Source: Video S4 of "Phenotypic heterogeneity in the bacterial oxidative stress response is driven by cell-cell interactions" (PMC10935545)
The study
The authors grow E. coli in a "mother machine", a microfluidic chip of narrow dead-end growth trenches opening onto a channel of flowing medium, and film single cells exposed to hydrogen peroxide (H2O2).

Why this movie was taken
Wild-type cells and ΔoxyR cells, which lack the transcription factor that senses H2O2 and induces scavenging enzymes, are loaded together. Seven trenches are in view, numbered here from the left; trenches 1, 2, 4 and 7 hold a mix, and in 1, 2 and 4 a ΔoxyR cell sits at the closed end (apparently the top). Medium with 100 µM H2O2 flows from time 0. Overlay: red, constitutive PRNAI-mKate2 marking cell bodies; cyan, PgrxA-SCFP3, reporter of the OxyR response; YFP, MutL-mYPet, which forms foci at DNA mismatches. The ΔoxyR strain may also carry a YPet marker (not certain for this movie). One frame per 3 min; printed clock -9 to 591 min. Scale bar 10 µm.

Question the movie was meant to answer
How do growth, position and reporter signal of the two cell types change over time in shared trenches under H2O2?

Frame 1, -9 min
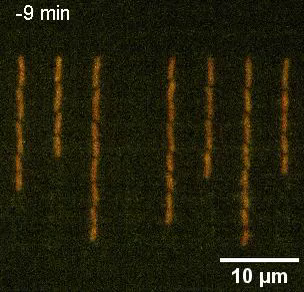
Each trench holds a single file of E. coli that feeds by diffusion from the channel at its open end. As the cells elongate and divide, they normally push their neighbours toward that mouth and the flow carries the outermost ones away, while the cell at the closed end stays put. H2O2 will enter by the same route and cross membranes readily. In wild-type cells it oxidises OxyR, which is known to induce the scavengers catalase (KatG) and peroxidase (AhpCF), along with grxA, whose promoter drives the SCFP3 reporter. ΔoxyR cells cannot mount this induction. Because scavenging cells also remove H2O2 from their surroundings, the mixed trenches test whether wild-type cells nearer the mouth can shelter a mutant deeper in.

Nine minutes before treatment, the population looks unstressed: rods about 3-4 µm long, with dim gaps between neighbours, form files of roughly 13-24 µm. mKate2 marks all the cells, and no PgrxA signal rises above background, so the OxyR response is at most basal. YFP signal is diffuse, without clear MutL foci, though noise could hide weak ones. The cells differ slightly in mKate2-to-YFP balance, but not enough to assign genotype, and one frame cannot show growth rate.

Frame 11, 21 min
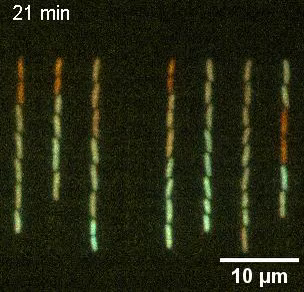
The wild-type cells have switched on the OxyR regulon, and this separates the genotypes. PgrxA signal is faintly detectable by about 12 min and strong by 21 min, a lag that fits fast OxyR oxidation followed by synthesis and maturation of SCFP3. Cells that stay dark for PgrxA but keep mKate2 are presumably ΔoxyR: the cells at the closed end of trenches 1, 2 and 4, and a mid-file pair in trench 7.

Induction is stronger toward the mouth in trenches 3, 4 and 5, as expected if outer cells consume H2O2 before it diffuses inward. The gradient is not universal: trench 6 responds weakly, and its outermost cell is dim, perhaps because damage limits its protein synthesis.

Files in trenches 2, 5 and 7 lengthen more slowly for about 12 min after H2O2 arrives, then faster, suggesting brief inhibition followed by adaptation. The mutants have also elongated, about 1.5-fold since -9 min, consistent with shelter by wild-type neighbours but not yet proof. MutL shows no persistent foci.

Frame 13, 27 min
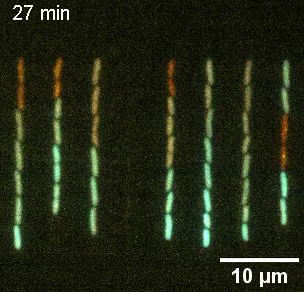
The wild-type cells are still building up their OxyR response, and H2O2 screening seems to depend on how many of them line the path. PgrxA signal rises further, most strongly toward the mouth in trenches 1, 4 and 5, while wild-type cells at the closed ends of trenches 3, 5 and 6 stay weaker. In short trench 7, the wild-type pair at the closed end brightens clearly, so peroxide probably reaches them past only two wild-type cells and two poorly scavenging mutants. The outermost cells of trenches 2, 3 and 7 are not their trench's brightest, perhaps because full exposure limits synthesis.

The closed-end mutants in trenches 1, 2 and 4 lengthen by about 10% in 6 min, much like the wild-type files, whereas the trench 7 mutants barely lengthen, which fits weaker shelter. A bright spot in one of them could be a MutL focus, but one frame cannot establish that. Growth and flow remove the outermost cells of trenches 3, 4 and 6, including the dim one.

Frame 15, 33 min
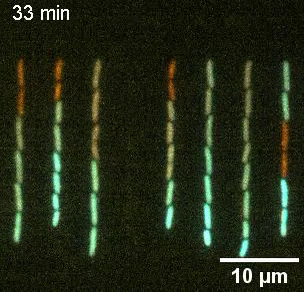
The outer wild-type cells keep raising their OxyR output, while growth now differs between sheltered and exposed mutants. PgrxA signal jumps in the mouth cells of trenches 2 and 7 and at the tip of trench 6. Outermost cells that lagged at 27 min in trenches 2 and 7 have largely caught up, so full exposure probably delayed their reporter synthesis rather than capping it. Closed-end cells of trenches 3 and 6 stay weak.

In trenches 1 and 4 the closed-end mutants lengthen by about 10-11%, but the trench 2 mutants by only about 7%. The trench 7 mutants do not measurably lengthen, though the wild-type pair behind them grows by roughly 13%. Peroxide is thus the likelier brake there than scarce nutrients.

The mutant's bright spot persists at 30 min in nearly the same place and is gone by 33, which fits a transient MutL focus at a mismatch being repaired, if this strain carries MutL-mYPet. Flow removes the outermost cells of trenches 1, 4 and 5, thinning their screens.

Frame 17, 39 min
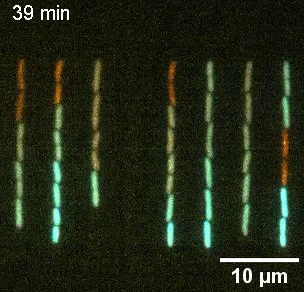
The closed-end ΔoxyR cells of trenches 1 and 4 grow about as fast as their wild-type neighbours, so shelter appears to be working there while the screens last. They lengthen by about 10% in 6 min, against about 9-10% for nearby wild-type cells, one of which divides in trench 4. Trench 2's mutants gain only about 6%, still behind their wild-type neighbours (about 9%), although their screen has lost no cell, so they are either less well protected or already damaged. In a companion movie of trenches with no PgrxA-positive cells, apparently mutants alone, growth is close to zero by about 30 min of treatment, which makes growth at this time a real benefit of the wild-type company.

Exposure still costs growth in trench 7. Its closed-end wild-type pair gains about 12% and the mutants almost nothing, while the pair at the mouth gains only about 4% despite strong PgrxA signal, so induction there probably does not fully offset the peroxide load. The outer cells of trenches 2 and 4 brighten further, but deeper wild-type cells barely change, perhaps because dilution by growth balances reporter synthesis.

Flow takes two outer cells each from trenches 3 and 6 and one each from trenches 1 and 5. The cells left in trenches 3 and 6 show no clear brightening yet, though SCFP3 synthesis and maturation would delay any response.

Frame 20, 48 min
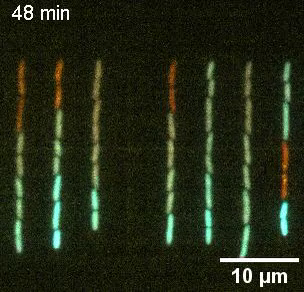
The wild-type cells have largely regained growth even at the exposed end, whereas the thinly screened mutants remain nearly arrested. In trench 7 the remaining mouth cell lengthens by about 12% in 9 min and is constricting, so its recovery suggests that induced scavenging is catching up with the load. The mutants just behind gain only about 3%, while the closed-end wild-type pair gains about 17% and one divides. New bright specks in the outer mutant could be MutL foci, but need to persist.

Closed-end mutants lengthen by about 15% in trenches 1 and 4, matching wild type, but by only about 10% in trench 2 against roughly 20% for its neighbours, so shelter there stays incomplete.

After their earlier losses, the outer cells of trenches 3 and 6 brighten modestly for PgrxA, consistent with a delayed response to greater exposure. Flow removes one outermost cell each from trenches 2, 4, 5 and 7. The trench 5 cell shows only mKate2 at 42 min, probably because it left between channel exposures; at 39 min it was strongly PgrxA-positive, so it is not a mutant.

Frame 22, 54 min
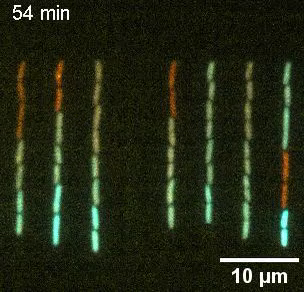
The wild-type screen works as a moving barrier: its growth keeps pushing the most strongly induced cells out of the trench, and deeper cells then become the new front line and induce further. Flow removes the outermost cells of trenches 1, 2, 4, 5 and 6. In trench 1 the newly exposed pair brightens for PgrxA by 54 min, while trench 4's new mouth cells have not visibly responded yet. Trench 3 also brightens several cells from the mouth, although it loses none now.

Mutants still sort by shelter. In trenches 1 and 4 they lengthen by about 10%, like the wild-type cells beside them. Trench 2's gain about 7% against roughly 12%, again only partly protected. Trench 7's stay arrested, between a closed-end wild-type group growing by about 12% and a mouth cell that grows by about 6% and has now divided.

The trench 7 specks have faded, so they were at most transient MutL foci. A new one in the trench 2 mutant needs to persist.

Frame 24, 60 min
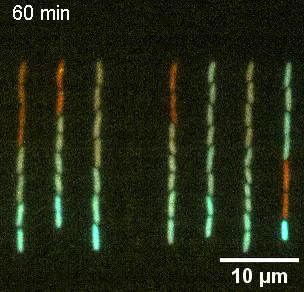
The closed-end mutants hold different growth rates behind their screens: those in trenches 1 and 4 stay close to wild type, while trench 2's lag steadily, so the trench 2 cells are probably under more peroxide or more damage than they can fully tolerate. In 6 min the mutants lengthen by about 8-9% in trench 1 and 11% in trench 4, but only about 6% in trench 2, where neighbouring wild-type cells gain about 9-12%. The exposed trench 7 mutants gain almost nothing, while the wild-type group behind them gains about 10%; their arrest still tracks genotype plus thin shelter.

Flow carries off the outermost cell of trenches 2, 3 and 7, leaving a single wild-type cell to screen the trench 7 mutants. In trench 3 the next cell brightens for PgrxA as it becomes the front. Mouth cells of trenches 1 and 6 also brighten without a new loss, probably a delayed response to earlier losses plus SCFP3 maturation.

In the trench 2 mutant a bright spot remains but shifts toward the closed end, so one persistent MutL focus is possible, not established.

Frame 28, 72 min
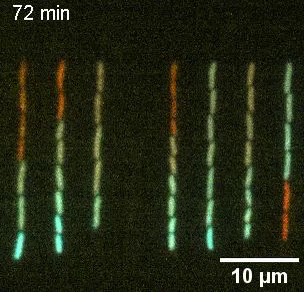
The trench 7 mutants have lost their last wild-type screen. Flow removes the mouth cell between 66 and 69 min, leaving the two ΔoxyR cells as the outermost in the trench. Their combined length is unchanged over 12 min, while the wild-type group behind them grows by about 21% and pushes them bodily toward the flow, so position here is set by neighbours' growth. That group shows no clear PgrxA rise yet, but only about 3-6 min have passed since the loss.

Sheltered mutants diverge. Those in trench 4 lengthen by about 22%, like adjacent wild-type cells, trench 1's by about 17% against 25-30%, and trench 2's by only about 10% against roughly 25%. Trench 2 lost no screening cells and its mouth cell divided, so screen length alone does not predict mutant growth; accumulated damage may contribute. Its bright spot is no longer distinct, weakening the case for a lasting MutL focus.

Flow also thins the other wild-type files. The new mouth cells of trenches 1 and 5 brighten for PgrxA, continuing the moving-front response.

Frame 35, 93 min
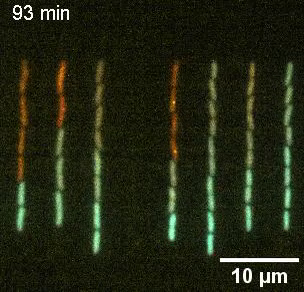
The exposed ΔoxyR lineage in trench 7 is now eliminated: its two cells no longer grow but are not seen to lyse, and wild-type growth pushes them into the flow. The outer mutant leaves by 78 min. The other keeps an almost constant length until 90 min and is gone by 93. Behind them, the wild-type group lengthens by about 40% and goes from four to eight cells. Even after losing that screen, its outer cells only hold their PgrxA signal while the closed-end ones dim, so induced scavenging plus dilution by growth probably suffices.

Sheltered mutants still rank as before but are slowing. Trench 4's lengthen by about 33%, near adjacent wild type (about 37%), and trench 1's by about 20%, their rate falling from about 7 to 3% per 6 min. Trench 2's gain only about 12% beside wild-type cells gaining about 45%. Flow cuts the screens to two cells in trench 1 and three in trenches 2 and 4; trench 1's mutants slow as their screen shrinks from about 12 to 6 µm, which fits rising exposure. Trench 1's new front pair is already brightening for PgrxA. Two sharp spots in trench 4's mutants at 93 min are candidate MutL foci, pending persistence.

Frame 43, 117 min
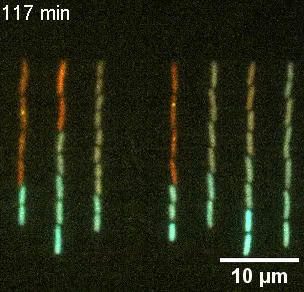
Mutants that were only lagging now come close to arrest where the wild-type screen is thin. In trench 1, screened by just two wild-type cells, the mutants lengthen by about 4% in 24 min, after about 20% in the preceding 21, and from about 100 min they gain only about 1% per 6 min. The adjacent wild-type cell grows by about 60% and divides, so nutrients still reach this depth. Its outer neighbour brightens strongly for PgrxA, signalling a high peroxide load, divides, and is washed away between 111 and 114 min.

Trench 4's mutants still gain about 23%, but now clearly trail adjacent wild type (about 40-50%) and slow from about 7 to 3-4% per 6 min as their screen shortens from about 10 to 7 µm. Trench 2's gain only about 6% although division extends their screen to five cells, which favours lasting damage over present exposure alone.

A bright spot holds its place in a trench 1 mutant from 96 min onward. It could be a persistent MutL focus from unrepaired mismatches, or an aggregate. Trench 4's spots come and go.

In trench 6, losses by 105 min expose a pair that becomes the strongest PgrxA expressers, whereas trench 7's wild-type cells dim, consistent with dilution by growth.

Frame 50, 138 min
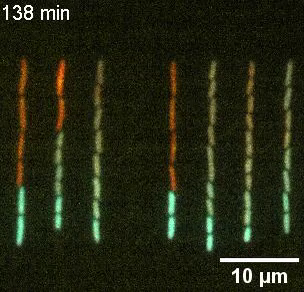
The ΔoxyR lineages have now nearly stopped growing in all three shared trenches, and in trench 4 arrest completes a gradual slowdown as the wild-type screen thins. Its mutants were already slow before this interval's loss: they gain about 3% by 123 min, when flow takes the outermost of three wild-type screeners, then about 2% to 129 min and about 1% to 138. The two remaining screeners grow by more than 20% in the last 15 min and brighten for PgrxA by 129 min, so the H2O2 reaching that depth has probably risen while nutrients still suffice. The loss fits the final stop but cannot alone explain a decline that preceded it.

Trench 1's mutants gain only about 1-2% beside wild-type cells gaining nearly 50%. Trench 2's also gain only 1-2%, behind a longer screen, still favouring accumulated damage. Without mutant growth, only wild-type growth moves the front outward there.

Elsewhere the moving front continues: trench 6 loses its strongest PgrxA pair, while trench 5's newly exposed cells brighten. Trench 1's long-lived spot fades to indistinct by 138 min, weakening but not excluding a stable aggregate.

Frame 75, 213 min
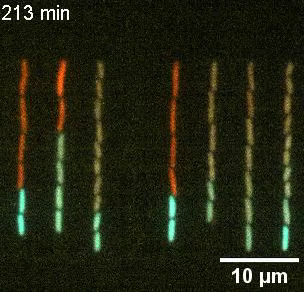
Arrest now locks the ΔoxyR cells in place. Over 75 min those in trenches 1 and 2 show almost no measurable growth and trench 4's gain about 3%. At the closed end nothing pushes them out, so they fill much of trenches 1 and 4, leaving room for only one to three wild-type cells before flow removes any excess. Trench 1's screen lengthens by about 80% between 150 and 189 min, then loses cells. These thin screens carry the strongest PgrxA signal, consistent with a heavy peroxide load. Trench 2's longer screen, still four to six cells, keeps a graded signal: its innermost cells brighten slightly and its mouth cells dim a little, so shelter has not visibly improved, and its mutants do not resume growth. The arrested mutants stay about 3.3-4.7 µm long, near the upper end for wild type, so division has stopped along with elongation. They keep their shape and gain mKate2 relative to YFP, so they have not lysed, but viability is unknown.

In trenches 3, 5, 6 and 7, deep wild-type cells lose PgrxA signal, probably because screening lowers OxyR activity and growth dilutes SCFP3. The gradient is imperfect: one trench 5 cell outshines its outer neighbours at 189-201 min, suggesting cell-specific stress.

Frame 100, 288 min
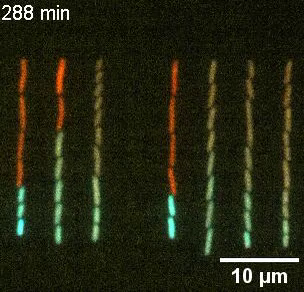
The strongest peroxide responders still grow quickly, so high PgrxA signal here marks successful adaptation rather than failure. In trench 4 the wild-type screen lengthens by about 65% from 237 to 264 min, a doubling time near 40 min; flow then trims it back to two cells. The ΔoxyR cells in trenches 1, 2 and 4 show no measurable growth over 75 min, yet stay intact.

Trench 1 shows how local screening can be. As its wild-type file lengthens and divides, the cells touching the mutants dim while the outermost stays bright.

In trenches 3, 5, 6 and 7, by contrast, even mouth cells induce only modestly, and trench 7's bright outer cells give way to dimmer ones. Those replacements come from a sheltered reservoir and may leave before SCFP3 accumulates, whereas the founders in trenches 1 and 4 are never fully sheltered. Lower local peroxide from collective scavenging could also contribute.

A single spot in trench 5 at 264 min is at most a transient MutL focus.

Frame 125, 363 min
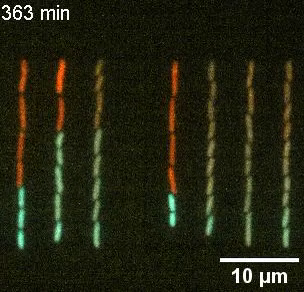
The ΔoxyR cells stay arrested while the wild-type screens beside them keep growing fast and show a weaker overall OxyR response. Trench 4's screen lengthens by about 25% from 288 to 300 min, is trimmed, regrows by about 70-75% from 312 to 351 min (doubling near 50 min), then loses cells again and ends as two. PgrxA signal falls by roughly 15% across that screen. Trench 1's fall has another origin: flow carries off its exceptionally bright outer lineage by 318 min, and the cells left behind, including those touching the mutants, change little. As neither screen is much longer overall, more screening explains trench 4's dimming poorly; accumulated scavengers may be lowering peroxide inside each cell, though less H2O2 in the medium is also possible.

In trench 3, flow removes the bright mouth cells by 312 min and exposes dim ones. The outer pair brightens by 339 min and is gone by 351; a new mouth cell is brighter by 363. That supports the idea that sheltered replacements often leave before accumulating much SCFP3.

The mutants neither lengthen nor visibly lyse, so milder conditions, if present, have not restored growth.

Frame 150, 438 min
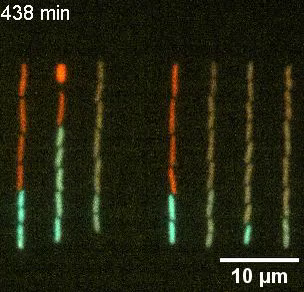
One arrested ΔoxyR cell now loses its rod shape, so its arrest has progressed to envelope failure even behind wild-type cells. From about 414 min, trench 2's closed-end mutant shortens from roughly 4 to 2.5 µm and visibly widens, which probably means its peptidoglycan wall no longer holds the rod. It keeps bright mKate2, so its membrane has not leaked its cytoplasm. Its sister shifts inward by about 0.7 µm, with the wild-type file behind it, partly filling the vacated space. Mutants in trenches 1 and 4 keep their shape and do not grow.

Trench 4's wild-type screen lengthens by about 55% from 363 to 399 min and brightens for PgrxA by roughly 10-15%, then loses its bright outer cell and by 438 min is back near its 363 min level. Its OxyR output therefore fluctuates as the screen grows and is trimmed, without regaining its earlier peak.

In trench 6, a cell just inside the mouth outshines its outer neighbour at 414 min; a bright pair, probably its daughters, follows, and one bright cell remains beside a much dimmer neighbour. Cell history, including inherited SCFP3, thus seems to matter alongside depth.

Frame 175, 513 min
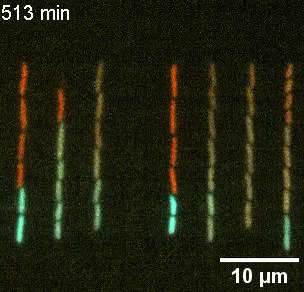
The misshapen ΔoxyR cell in trench 2 has now almost certainly lysed, taking arrest through to death. It first re-expands abruptly: within the 3 min to 441 it lengthens from about 2.5 to 3.5 µm, reaching 3.8 µm by 444, stays wider than before, and closes the gap to its sister. Its total mKate2 hardly changes, so this was a sudden change of shape or volume, as a failed wall yielding to turgor would allow, not a leak. It stays bright for another 45 min, shortening slightly, until 486 min; by 489 nearly all its mKate2 is gone, leaving a faint remnant. Its sister still blocks the only way out, and other mutants stay bright, so neither washout nor bleaching explains the loss. The sister shifts inward only about 0.3 µm, and mutants in trenches 1 and 4 remain intact without growing.

The wild-type screens keep dividing: trench 1's lengthens by about 50% from 450 to 477 min and trench 4's by about 45% from 462 to 489 min. Trench 4's, trimmed to two cells, then shows very strong PgrxA.

In trench 7, closed-end wild-type cells lose nearly all of their remaining PgrxA signal and approach the look of untreated cells, with mKate2 only slightly higher. They are somewhat shorter for a time but grow about as fast as those in trenches 5 and 6, so the change reflects a relaxed OxyR response more than slowing at depth.

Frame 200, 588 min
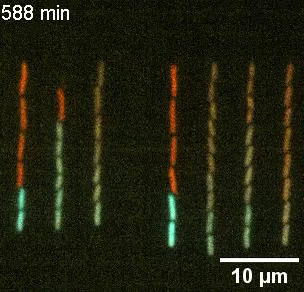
The movie ends with a stable division of fates: wild-type cells grow through the peroxide, whereas surviving ΔoxyR cells neither recover nor visibly lyse. Mutants in trenches 1 and 4 do not measurably lengthen. Beside them, trench 1's screen lengthens by about 50% from 537 to 564 min and trench 4's by about 55% from 549 to 588, doubling near 45 and 60 min before or after trimming by flow. Both keep strong PgrxA, though trench 1's dims somewhat by the end.

In trench 2, the lysed mutant's place stays empty and its sister hardly moves, so wild-type growth mainly pushes toward the mouth rather than compacting the file inward.

Trench 7's cells with little PgrxA signal spread from the closed end through most of the file while flow removes cells at the mouth. They grow with a doubling time near 50 min, like those in trenches 5 and 6, and their mKate2-YFP balance is close to that before treatment, so they are probably well-screened cells whose OxyR response has relaxed and whose SCFP3 has been diluted by growth. Trenches 1 and 4 stay bright at the same time, so peroxide has probably not vanished from the medium. Trench 6's outer cells brighten for PgrxA as the file extends toward the mouth. No persistent MutL foci appear.

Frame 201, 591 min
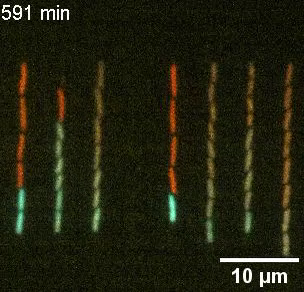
The wild-type cells are still dividing the trench space between growth and flow in the last 3 min, and trench 4's arrested mutants are left with one wild-type screener. Flow removes its outer partner, a strongly PgrxA-positive cell; the remaining cell is about as bright and about 5% longer, so it is already adapted to a heavy peroxide load. Flow also takes the outermost cells of trenches 5 and 6. The cells behind them reach the mouth without clear brightening, as 3 min is too short for new SCFP3 to mature.

Trench 7's low-PgrxA file lengthens by about 6%, trench 1's screen by about 5% and trench 3's file by about 4%, in line with doubling in roughly 40-50 min. Near-basal OxyR output in trench 7 therefore goes with normal growth. The ΔoxyR cells in trenches 1, 2 and 4 neither lengthen nor lyse. Their long arrest fits lasting damage, but without a washout of H2O2 the movie cannot show whether they could recover.

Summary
The wild-type cells sense H2O2 through OxyR, induce scavenging and keep growing, while ΔoxyR cells depend on peroxide being removed before it reaches them. PgrxA signal appears in wild type by about 12 min and is strong by 21 min, usually highest near the mouth, after a brief growth slowdown. Growth pushes the most induced cells into the flow, and deeper cells often induce as they become the new front.

The trench 7 mutants, screened by few wild-type cells, almost stop growing by 27 min and are pushed out between 78 and 93 min. Closed-end mutants keep growing and dividing at first, near wild-type rate in trenches 1 and 4 and always slower in trench 2, then slow gradually and nearly stop by about 100-138 min. They remain in place without measurable recovery. One in trench 2 loses its shape from 414 min, re-expands abruptly at 441 and has almost certainly lysed by 489. Wild-type cells still double in roughly 40-60 min late on, and their PgrxA signal falls deep in trenches 3, 5, 6 and 7, in trench 7 nearly to the untreated level.

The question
The movie answers the descriptive question clearly. Wild-type cells induce PgrxA in a mostly graded pattern and sustain growth (48, 93 and 591 min), whereas ΔoxyR cells stay PgrxA-dark, grow temporarily behind wild type, then arrest (93 against 363 min). Position decides retention: mid-file mutants in trench 7 are expelled by 93 min, while closed-end mutants are trapped.

It answers only partly whether wild-type scavenging causes the protection. In trenches 1 and 4 mutant growth falls step by step as the screen shortens (in trench 4 from about 16 µm at 63 min to 5 µm at 123), which supports this, but trench 2's mutants arrest behind 13-16 µm of wild-type cells. A companion movie of trenches with no PgrxA-positive cells, apparently mutants alone, shows growth close to zero by about 30 min, whereas the sheltered mutants here still grow at 93; whether the peroxide dose was the same is not stated there. Peroxide was not measured and few trenches are shown.

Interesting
First, protection may limit itself. From 48 to 93 min the mutant files in trenches 1 and 4 grow from about 9 and 6 to 15 and 12 µm, displacing wild-type screeners; once arrested, they confine the survivors near the mouth, where PgrxA stays high. I am moderately confident. Longer trenches or varied screen lengths, with a peroxide sensor, would test it.

Second, arrested mutants gain mKate2 relative to YFP and stay intact for hours, yet one shortens and widens over about 25 min, re-expands within 3 min without losing mKate2, and loses it all within 3 min some 45 min later. Lasting damage with late wall failure is plausible; the lysis is nearly certain, its cause is not. H2O2 washout, membrane-integrity dyes and wall labelling would separate dormancy from death.

Third, trench 7's late wild-type file returns almost to its untreated appearance while still growing (513-591 min), although trenches 1 and 4 stay strongly induced. Collective scavenging by a full wild-type file, with SCFP3 diluted by growth, would explain this better than a fall in the supplied peroxide; my confidence is moderate, and a lineage difference is not excluded. A short-lived reporter, a peroxide sensor and more trenches would test it.

